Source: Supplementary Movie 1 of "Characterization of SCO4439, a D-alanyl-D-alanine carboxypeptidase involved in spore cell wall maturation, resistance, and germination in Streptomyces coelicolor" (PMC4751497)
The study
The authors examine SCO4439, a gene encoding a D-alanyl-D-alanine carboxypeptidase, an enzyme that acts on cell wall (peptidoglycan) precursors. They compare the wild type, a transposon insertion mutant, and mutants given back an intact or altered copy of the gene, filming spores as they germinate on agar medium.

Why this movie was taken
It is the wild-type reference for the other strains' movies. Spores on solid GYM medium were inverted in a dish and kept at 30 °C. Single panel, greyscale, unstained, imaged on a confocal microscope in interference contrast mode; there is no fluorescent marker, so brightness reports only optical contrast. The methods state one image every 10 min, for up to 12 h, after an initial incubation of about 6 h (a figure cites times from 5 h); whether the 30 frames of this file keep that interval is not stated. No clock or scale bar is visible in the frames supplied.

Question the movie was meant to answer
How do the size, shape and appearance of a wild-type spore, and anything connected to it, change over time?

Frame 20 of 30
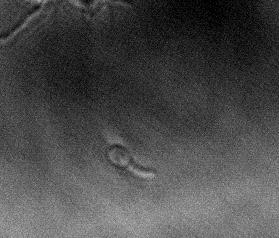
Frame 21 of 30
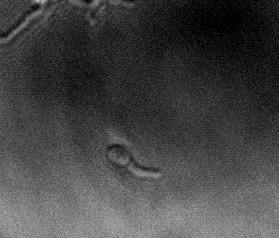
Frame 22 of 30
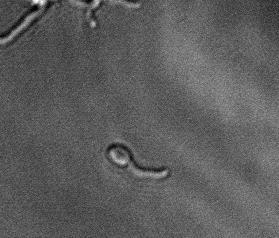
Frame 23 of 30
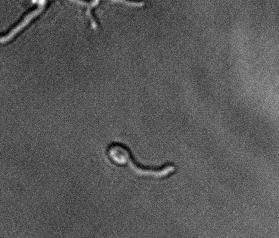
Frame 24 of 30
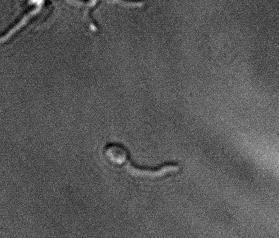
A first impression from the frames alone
Both clearly visible branches arise from the convex side of a bend in an older hypha. Seen: the side branch (clear by frame 22) projects from the outer side of the U-bend that the tip drew in frames 1-4. The lateral branch (spur at frame 26, clear attachment by frame 29) leaves the long filament close to where it turns shallower, on the outer side of that turn. Known: branch sites in Streptomyces follow DivIVA foci on the lateral wall, some of which split off from the tip as it passes. Inference: a turning tip may leave part of its polarity complex on the outer wall, or wall curvature and stress there may recruit it, so a steering event could preset a later branch. The second branch appears about ten frames after the tip passed the same place around frames 15-16, as a delayed mark would require. Only two branches are seen, so chance placement is possible.

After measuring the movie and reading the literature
Branches grow from the outside of bends
Both side branches followed in one wild-type mycelium grew from the outer side of an earlier bend in the thread, as did about 11 to 15 of 17 in a mutant film, a bias that earlier work already states for Streptomyces.

Streptomyces grows as threads that lengthen at the tip and sprout side branches behind. The first reader noticed that both clear branches of a neighbouring wild-type mycelium leave the outer side of a bend, and proposed that a turning tip leaves a mark there. No polarity marker was imaged, so that mechanism cannot be tested here.

The observation holds for 2 of 2 branches. The U-shaped bend is in place by frame 4; after registration on the central spore its apex stays at x 85-87 (9 of 10 frames), and the branch that is clear by frame 22 joins within a few pixels of it. The long filament already turned by 19-20 degrees at frames 16-18, before its spur at frame 26, and by 20-23 degrees at frames 29-30. So the branches did not bend their parents. Two branches on one mycelium could still be chance (p=0.25), and other bends in the field carry no clear branch.

Only one other film could be used. In Movie 2, a mutant, I picked 17 new branches by eye, unblinded, and traced each parent in an earlier frame. The branch lay on the convex side in 14, 15, 15 and 14 of 17 at four larger scales, but in only 11 of 17 (p=0.33) at the smallest. A further test asked whether branches sit at bends rather than anywhere along the parent. The mean turn at the branch was 20.8 against 15.4 degrees by chance with 15 px arms (p=0.028) and 24.8 against 18.1 with 20 px arms (p=0.008), but 15.1 against 13.3 with 10 px arms (p=0.22); three of 17 left nearly straight stretches. The side bias is thus moderately supported and the preference for bends weakly so. Branches facing open agar may be easier to see, which I did not test. Movies 3 and 4 could not be scored.

The source paper uses these films for spore swelling. Its time-lapse figure shows the spores, and the other figures and supplement page I opened do not analyse branch position.

The bias is already in print. PMC3297577, on the same species, says that a preference for branches on the outer side of curved hyphae has been reported, and models tip-focus splitting that depends on curvature. It cites Hempel et al. 2008, which I could not open.

Verdict: a real example of a known rule. What remains new is a small, unblinded count in one mutant film.

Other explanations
1. Chance: for two wild-type branches alone, both convex has p=0.25, so the main movie cannot exclude it. With the mutant film about 10%.
2. The growing branch bends its parent: against it, branch 2 turn 19-20 degrees before and 20-23 after, and the U bend about 16 frames before branch 1; in Movie 2 the parent was traced in an earlier frame. About 3%.
3. Later recruitment by wall curvature or stress instead of a mark left by the tip: not separable without a marker; about 30% against about 50%.
4. Geometry, crowding and visibility: outer sides often face open agar, where branches are easier to see and I chose the clearest cases by eye. Not tested; about 15-20% as the main cause.
5. Crossing hyphae mistaken for branches: unlikely for the two wild-type cases, whose outgrowth is followed; possible for one or two of 17 in Movie 2 (e.g. E, G).

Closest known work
Nearest, passages opened: PMC3297577 (Richards et al. 2012, S. coelicolor). It states 'a preference for branches to emerge on the outer side of curved hyphae has been reported [10]', infers that left-bending tips form foci on the right inner membrane, and models curvature-dependent tip-focus splitting; 42 branches (81%) traced to splitting, with DivIVA-EGFP. Same: species, outer-side rule, proposed mechanism. Differs: no marker here, but bend and later branch are followed in one film, and there is a count in an SCO4439 mutant.
Its ref. 10, Hempel et al. 2008, is the original report; NOT opened (guessed ids failed), so its count is unknown to me.
Abstracts only: PMC8348161, PMC8872289 (DivIVA and membrane curvature), PMC3877235 (bacteria bent in microchannels).
Keyword-searched: PMC3718342 (no match), PMC3575473 (nothing on bend side).
Left as new: only the mutant count.

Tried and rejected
Went against the reading: 10 px arms, side 11/17 (p=0.33) and position p=0.22; branches E and Y on the concave side at most scales; C, M and BB on nearly straight stretches; unbranched bends in the main movie; Movies 3 and 4 unscorable; several scales tried without correction for multiple tests.
Rejected: the branch bends the parent; drift or duplicate frames. Short traces centred on bends were not a fair position test, so longer parents were used.
Left out of the Movie 2 score by eye: out-of-focus branches, those already visible in frame 1, and crossing regions.

